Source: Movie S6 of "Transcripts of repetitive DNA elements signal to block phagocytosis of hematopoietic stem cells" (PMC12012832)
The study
The authors film macrophages meeting newly formed haematopoietic stem and progenitor cells (HSPCs) in live zebrafish embryos, and test which signals on and in the HSPCs affect the encounter. From earlier work, a macrophage may engulf an HSPC completely ("dooming") or take a small portion of its material without killing it ("grooming").

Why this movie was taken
HSPCs differ in whether they express isg15, an interferon-stimulated gene used here as a reporter of an antiviral-type response. This movie follows encounters with macrophages in an embryo carrying that reporter; no drug treatment is mentioned. Red: Runx1 (runx1+23:mCherry, HSPCs). Blue: Mpeg (mpeg1:BFP, macrophages). Green: Isg15 (isg15-EGFP). Single panel, rendered view. Embryos in the study were generally imaged at about 3 days post-fertilisation; the exact age and tissue are not stated for this file. Printed clock (h:min:s) runs from 0 to about 1 h 25 min; scale bar 20 µm.

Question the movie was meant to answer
How do macrophages and HSPCs, including any HSPC with isg15 signal, behave towards each other over time, and what becomes of the HSPCs?

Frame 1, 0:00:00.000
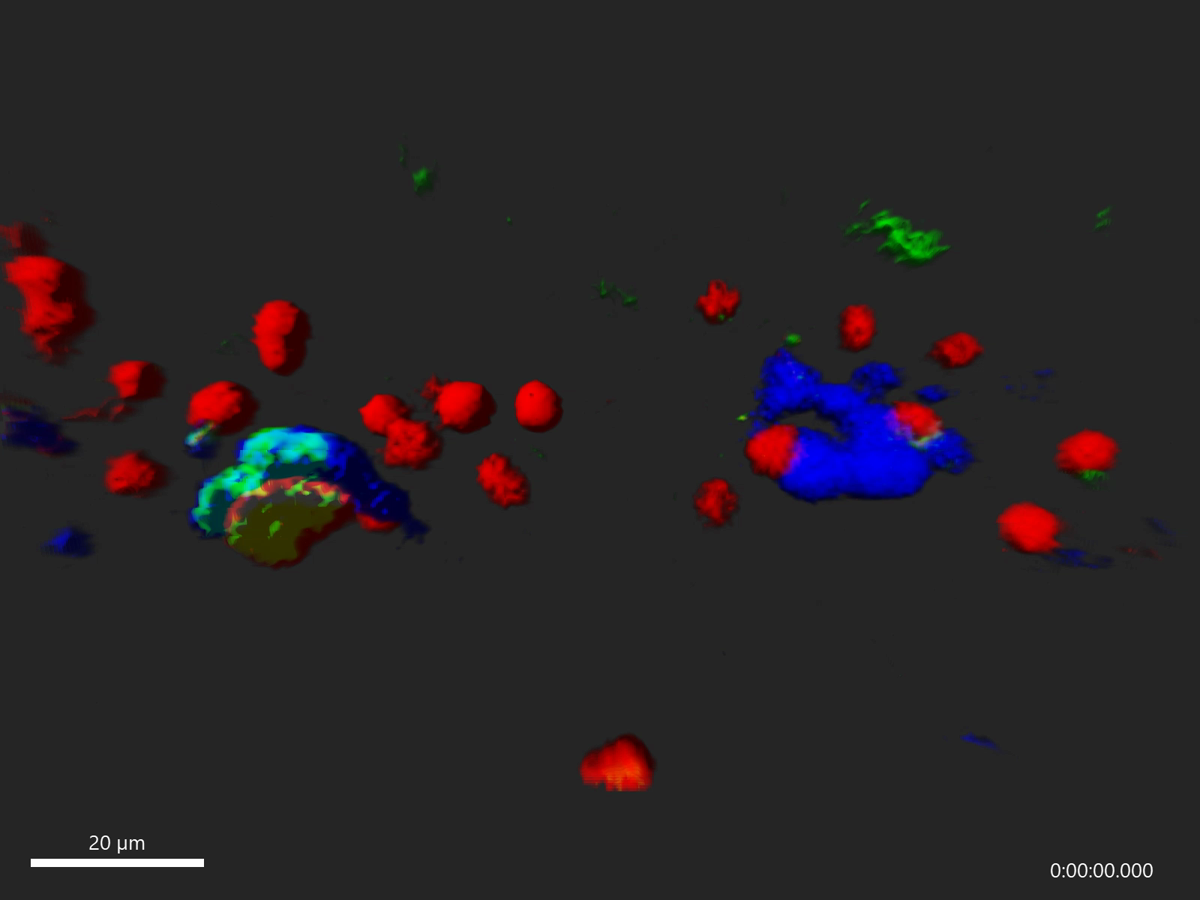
Newly formed HSPCs, marked by Runx1, are sharing their niche with Mpeg-labelled macrophages, which at this stage probably act as quality inspectors. In earlier work, surface Calreticulin on stressed HSPCs acted as an "eat-me" signal, and macrophages then held the cells, took a portion of their material (grooming) or engulfed them whole (dooming) (PMC9524573). The isg15 reporter adds the question of whether an HSPC's interferon-type state changes that outcome. EGFP is stable, so it reports past as well as current promoter activity.

At the start, most HSPCs are compact, separate, roughly 5–7 µm across, and without clear isg15 signal. Two large macrophages are already engaged. One, lobed and with little isg15 signal, holds an HSPC against one end, with slight Runx1–Mpeg overlap at the border, and a second HSPC on its opposite side, where a little isg15 signal lies. Most of the first cell's body is still outside, so this is contact rather than proven uptake.

The other macrophage carries strong isg15 signal itself and arches over a body about 13 by 8 µm, positive for both Runx1 and isg15. That body could be an isg15-expressing HSPC being embraced, more than one cell, or material already inside the macrophage. Its flat face looks like the cut edge of the rendered volume. Within that cut, Mpeg borders the upper side and the lower edge is free, which does not favour full enclosure, but one frame cannot decide.

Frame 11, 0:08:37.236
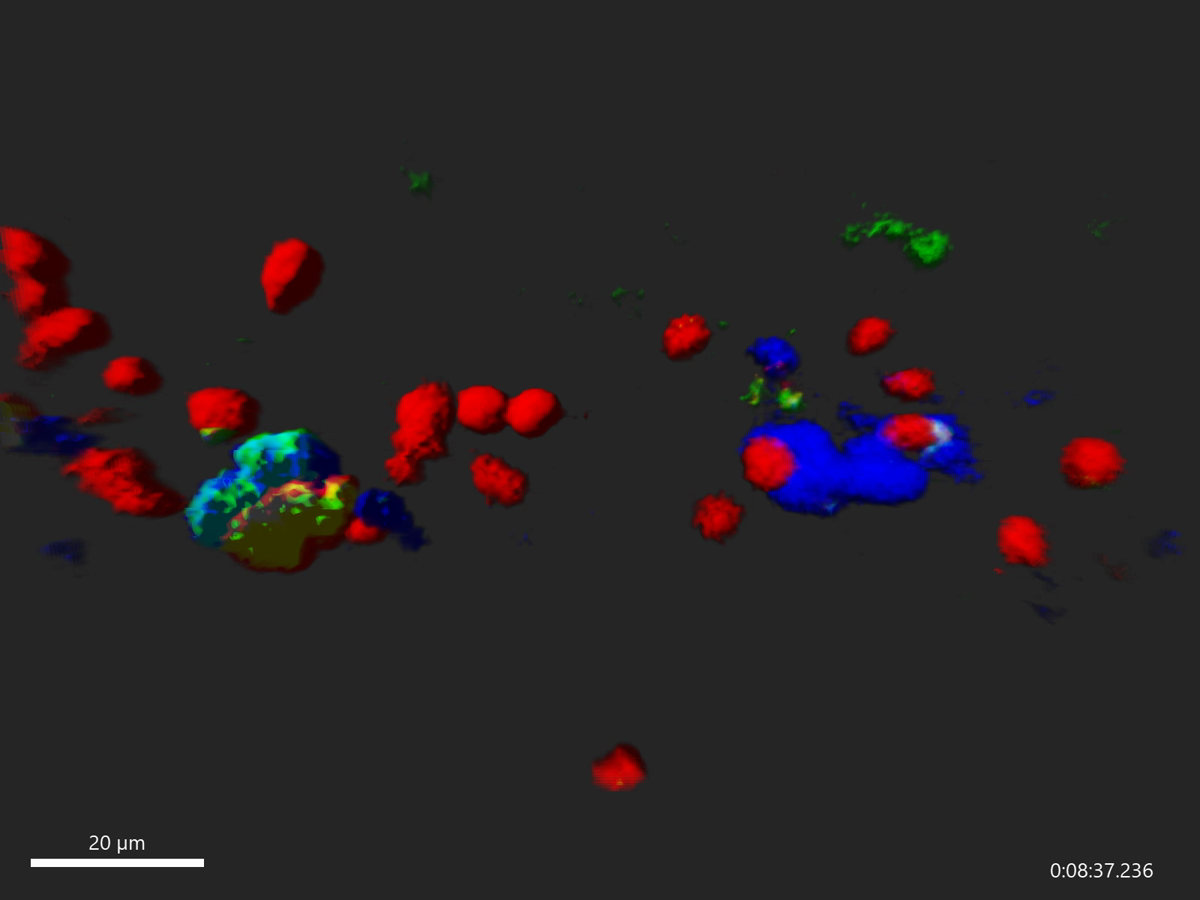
Both macrophages keep hold of their HSPC cargo or partners while remodelling their own arms, so these are sustained contacts rather than brief touches. The macrophage with little isg15 signal pulls in its branched upper processes and gathers into two thick lobes, probably by actomyosin contraction. A Mpeg-positive piece is left above it, either shed or joined by a strand too thin to render, with small isg15-positive specks between them. Its two HSPCs stay attached. The one at the end now sits deeper against the lobe, with Mpeg bordering more of its outline; this fits tighter embrace or early cup formation, but the HSPC is still whole and its face exposed.

The isg15-positive macrophage still caps the Runx1/isg15 body, which persists without visible breakup, although the macrophage's trailing arm now looks separate. Whether that body is inside remains open. A nearby unengaged HSPC appears stretched toward this macrophage by the end, perhaps crawling, though a second cell moving in alongside it would look similar.

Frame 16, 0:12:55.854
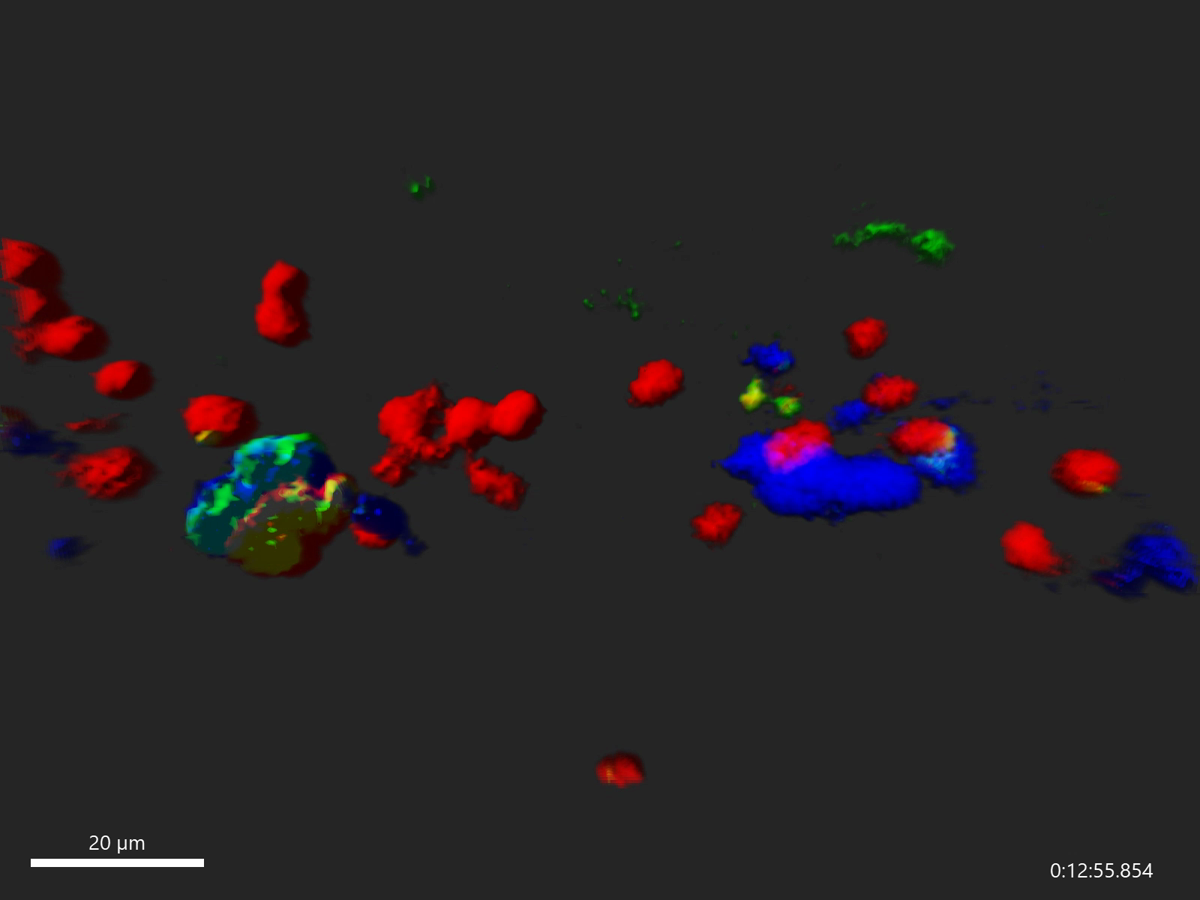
The macrophage with little isg15 signal keeps its grip on the first HSPC but repositions around it, merging its two lobes into a long body and pushing a pointed process out past the HSPC, probably by actin-driven protrusion. That HSPC now rides on the macrophage's flank. Its lower half overlaps Mpeg while its upper half stays free and whole, so contact is broader but uptake is unproven; one cell lying in front of the other could add to the overlap. The rendered view updates only once here, so the speed of the change is unknown. The second HSPC stays cradled by an Mpeg lobe carrying isg15 signal.

The isg15-positive macrophage and its Runx1/isg15 body barely change, arguing against rapid breakup. The nearby stretched HSPC is compact again, so its reach was brief, or a second cell has left. A distant HSPC is now two-lobed, either dividing or two overlapping cells. Another Mpeg-positive cell has appeared near an unengaged HSPC.

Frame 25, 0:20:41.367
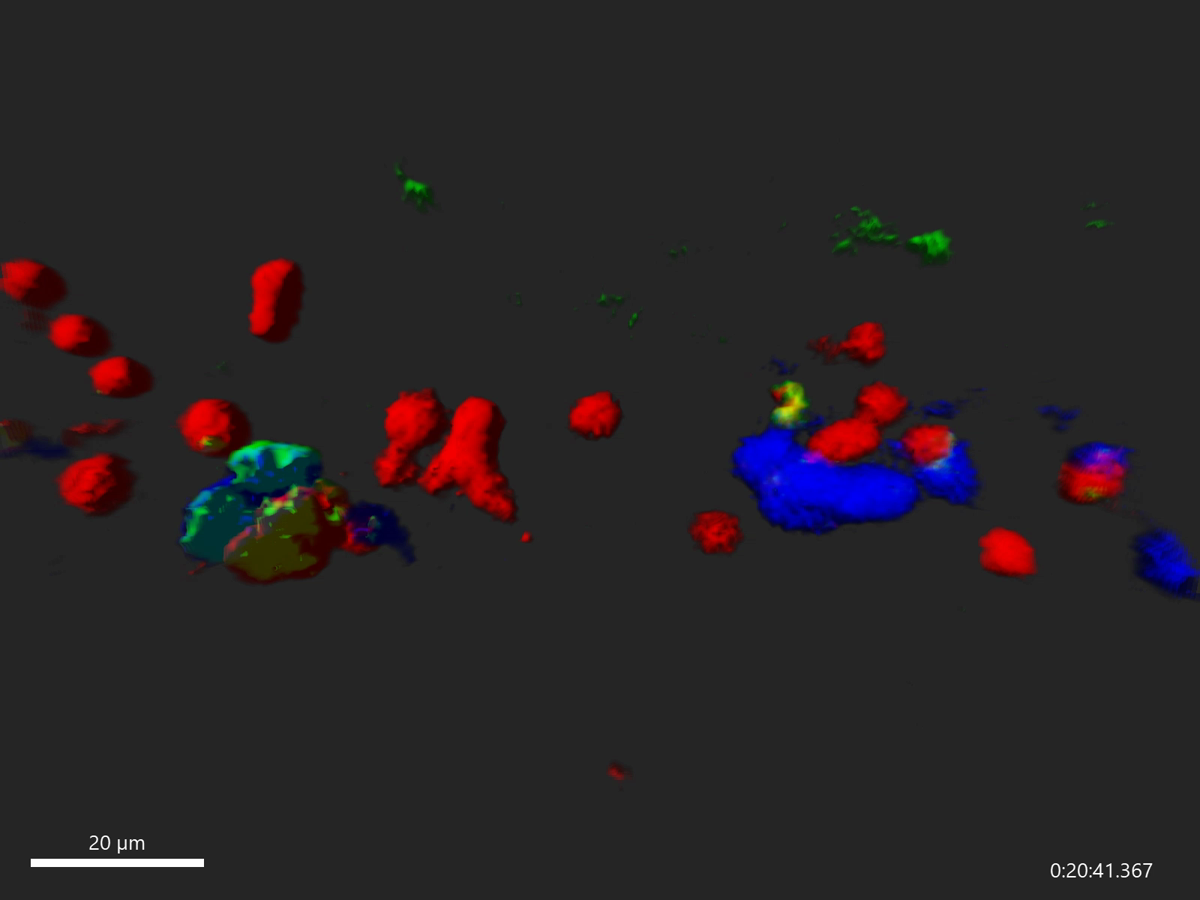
The macrophage with little isg15 signal appears to be loosening its hold on the first HSPC. That cell now sits farther along the macrophage's upper edge, whole and touching a neighbouring HSPC, and its broad Mpeg overlap has shrunk to a narrow border. This weakens the cup-formation reading; much of the earlier overlap was probably the cells lying against each other. A faint mixed Runx1–Mpeg speck in the macrophage's lobe could be grooming, but is too weak to show uptake. The second HSPC stays held, though its Mpeg lobe now looks nearly separate and may belong to another macrophage.

The isg15 specks are now one Runx1-positive clump against the macrophage, possibly HSPC-derived debris. A new encounter begins as Mpeg signal caps and partly overlaps a previously unengaged HSPC, which carries a small isg15-positive patch at its opposite edge.

The Runx1/isg15 body is no longer uniform: the end away from the main isg15-positive lobe now shows Runx1 without isg15, and isg15 covers a little under 60% of the exposed body, against about 70% at 0:13. EGFP may be lost there, or a second, isg15-negative cell may have come into the cut plane. Its macrophage has drawn its arch into two rounded isg15-positive lobes. The two-lobed distant HSPC becomes a single elongated body, giving no support for completed division.

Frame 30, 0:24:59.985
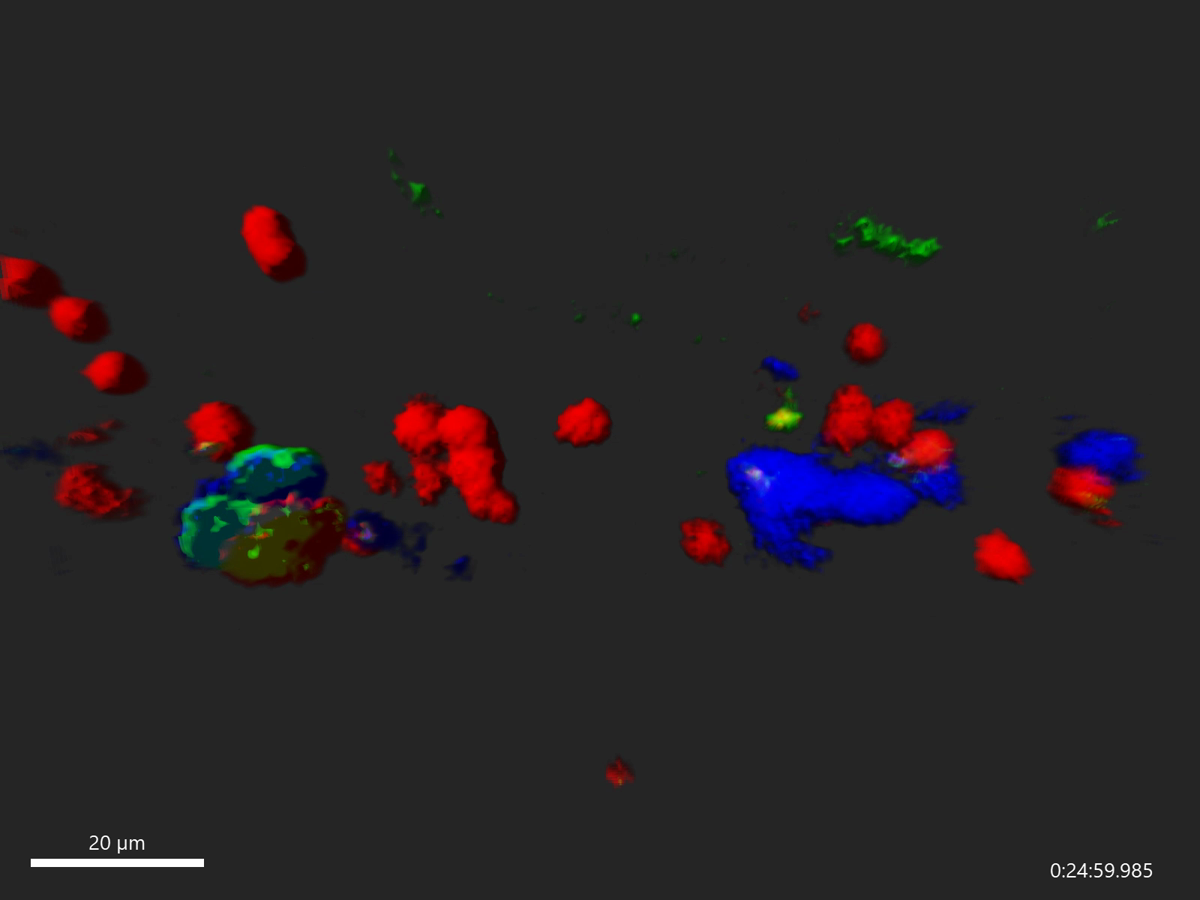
The macrophage with little isg15 signal is letting the first HSPC go. The HSPC has backed off, its overlap is gone, and only thin Mpeg wisps still reach it across a gap of about 1 µm, so this encounter is heading for release rather than dooming. The HSPC is whole beside its neighbour. The macrophage pushes a ragged new process from its opposite side, probably resuming actin-driven searching. A bright speck mixing Runx1, isg15 and Mpeg signals now lies in its lobe. The Runx1/isg15 clump has shrunk and separated from it, so the macrophage may have swallowed part of that debris; a bite from the departing HSPC is less likely, since that cell shows no clear isg15 signal. The second HSPC remains on its Mpeg lobe, with mixed specks at the border.

In the newer encounter, Mpeg overlap has given way to a side-by-side border, arguing against progressing engulfment. The isg15-positive macrophage still borders its Runx1/isg15 body, whose Runx1-only end persists, so that change is not a single-view flicker. Among nearby unengaged HSPCs, a ragged Runx1-positive piece now lies apart, perhaps shed by a neighbour.

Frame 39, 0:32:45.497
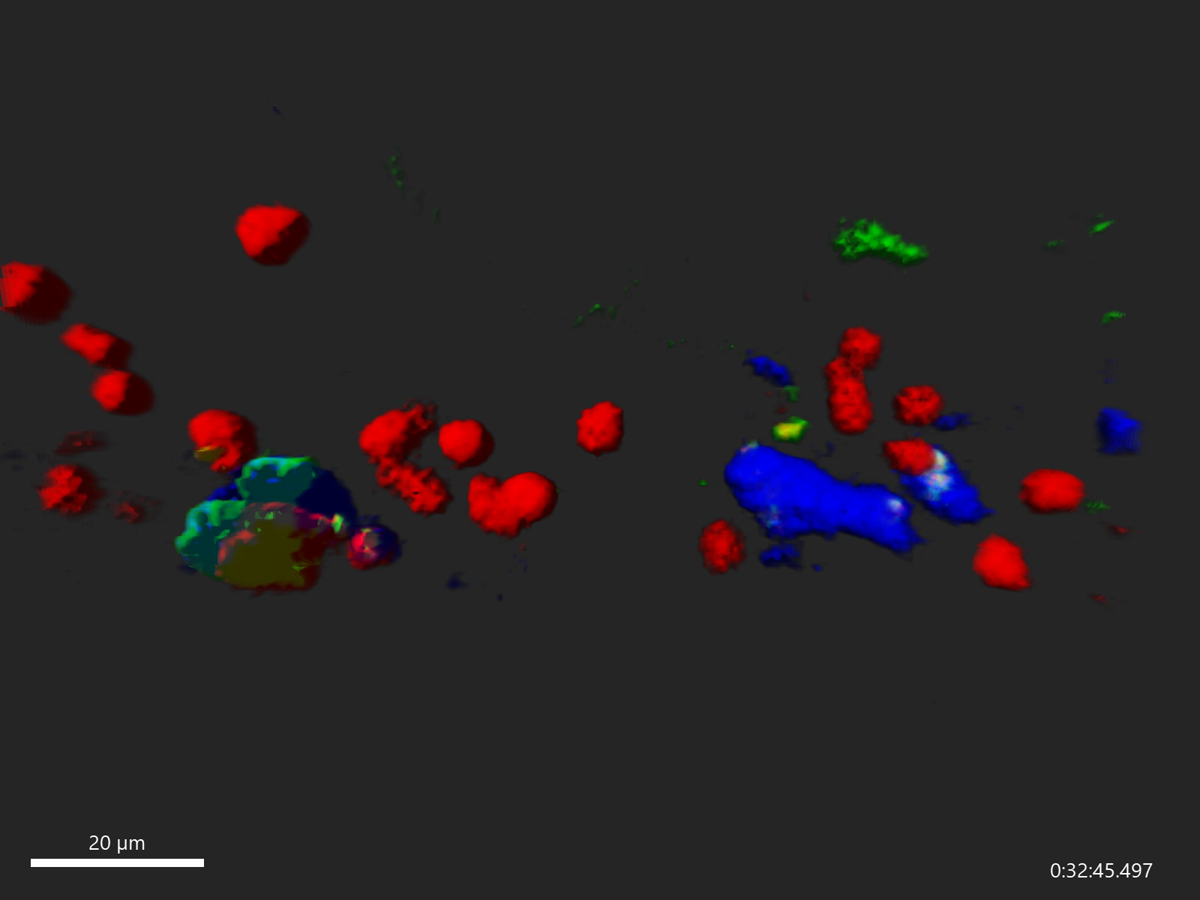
The macrophages are releasing HSPCs, and none is seen being consumed. The first HSPC is now fully clear, about 2 µm away at the first view update and about 4 µm by the end, intact and touching another HSPC. In the newer encounter, the HSPC and its Mpeg-positive partner still touch at 0:28 but are about 3 µm apart by 0:33, and the HSPC is whole, still with its small isg15 patch nearby: a second release.

The macrophage with little isg15 signal withdraws its ragged process, briefly extends a pointed one, then rounds that end again, as in actin-driven searching. Its bright mixed speck has dispersed into smaller spots, perhaps cargo being sorted, while the Runx1/isg15 clump stays outside.

The second HSPC's Mpeg lobe now looks like a separate macrophage. The HSPC has moved to its edge with nearly the same exposed Runx1 area, about 20 µm², while a brighter mixed patch lies in the lobe beneath. The steady size gives no support for deepening uptake; a small bite could still escape notice.

The isg15-positive macrophage keeps its Runx1/isg15 body, and an isg15-negative Mpeg lobe now shows clearly beside its isg15-positive ones, either part of the same cell or another macrophage. Next to them, a small Mpeg-positive body shows more Runx1 signal, probably ingested material or an overlapping HSPC. The ragged Runx1-positive piece is no longer separate, weakening the shedding idea.

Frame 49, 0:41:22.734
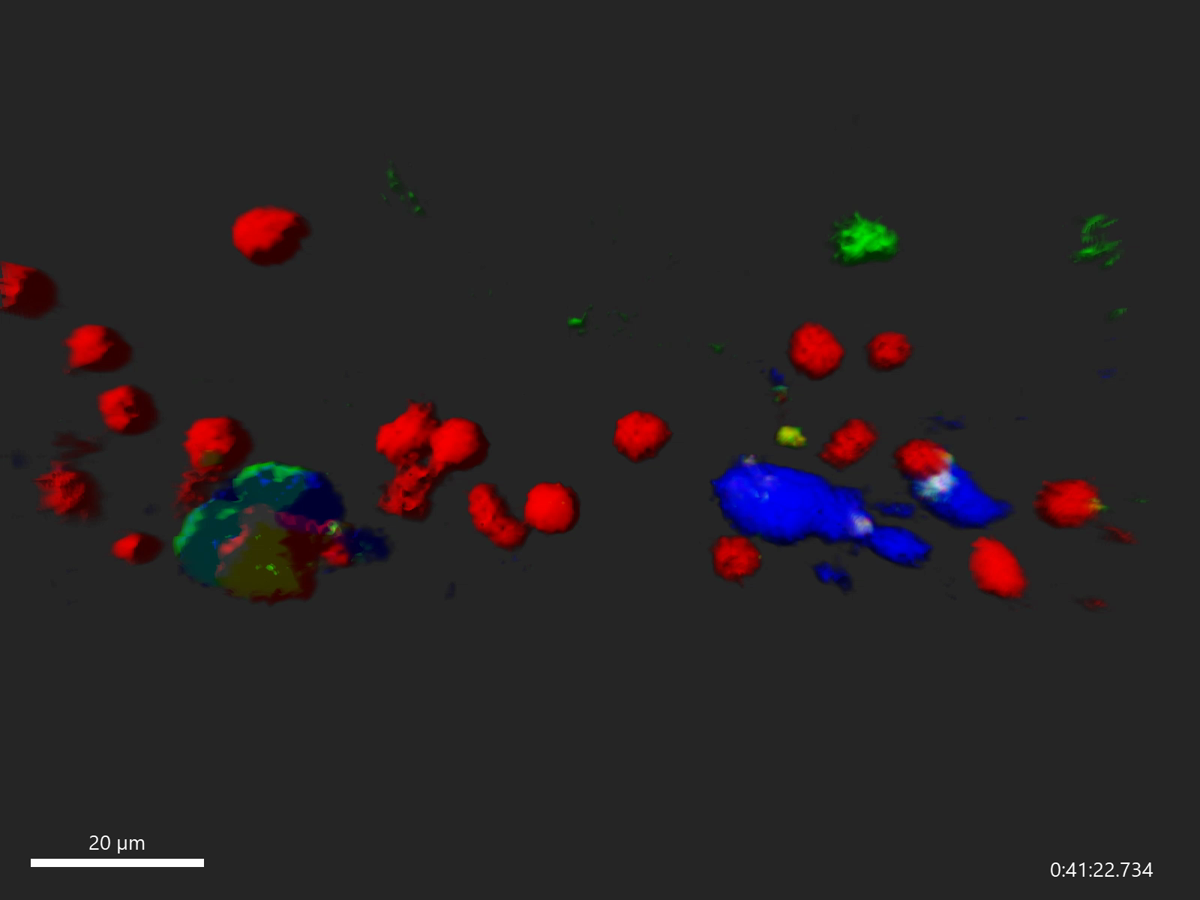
The macrophages keep sampling HSPCs without completing a new uptake. The macrophage with little isg15 signal shortens late in the interval and narrows near one end, leaving an Mpeg-positive lobe joined by a thin neck, probably through actomyosin contraction. Mixed specks persist inside it, so its small cargo has not been cleared. A previously unengaged HSPC now meets its underside, whole and without broad overlap.

The second HSPC stays at its macrophage's edge with an exposed Runx1 area of 20–21 µm², essentially unchanged. This argues against deepening uptake, although the mixed patch beneath it still allows a small amount of grooming.

The isg15-positive macrophage retains its Runx1/isg15 body, but the body's Runx1-only part enlarges, leaving isg15 over about half of the exposed face. A strip of Runx1–Mpeg overlap lies where this part meets the isg15-negative Mpeg lobe. Beside it, Runx1 signal now lies apart from the small Mpeg-positive body, so the ingestion I favoured there was more likely overlap. Elsewhere, a joined HSPC pair separates into one round and one narrow cell. Their unequal shapes suggest parting neighbours, but division remains possible.

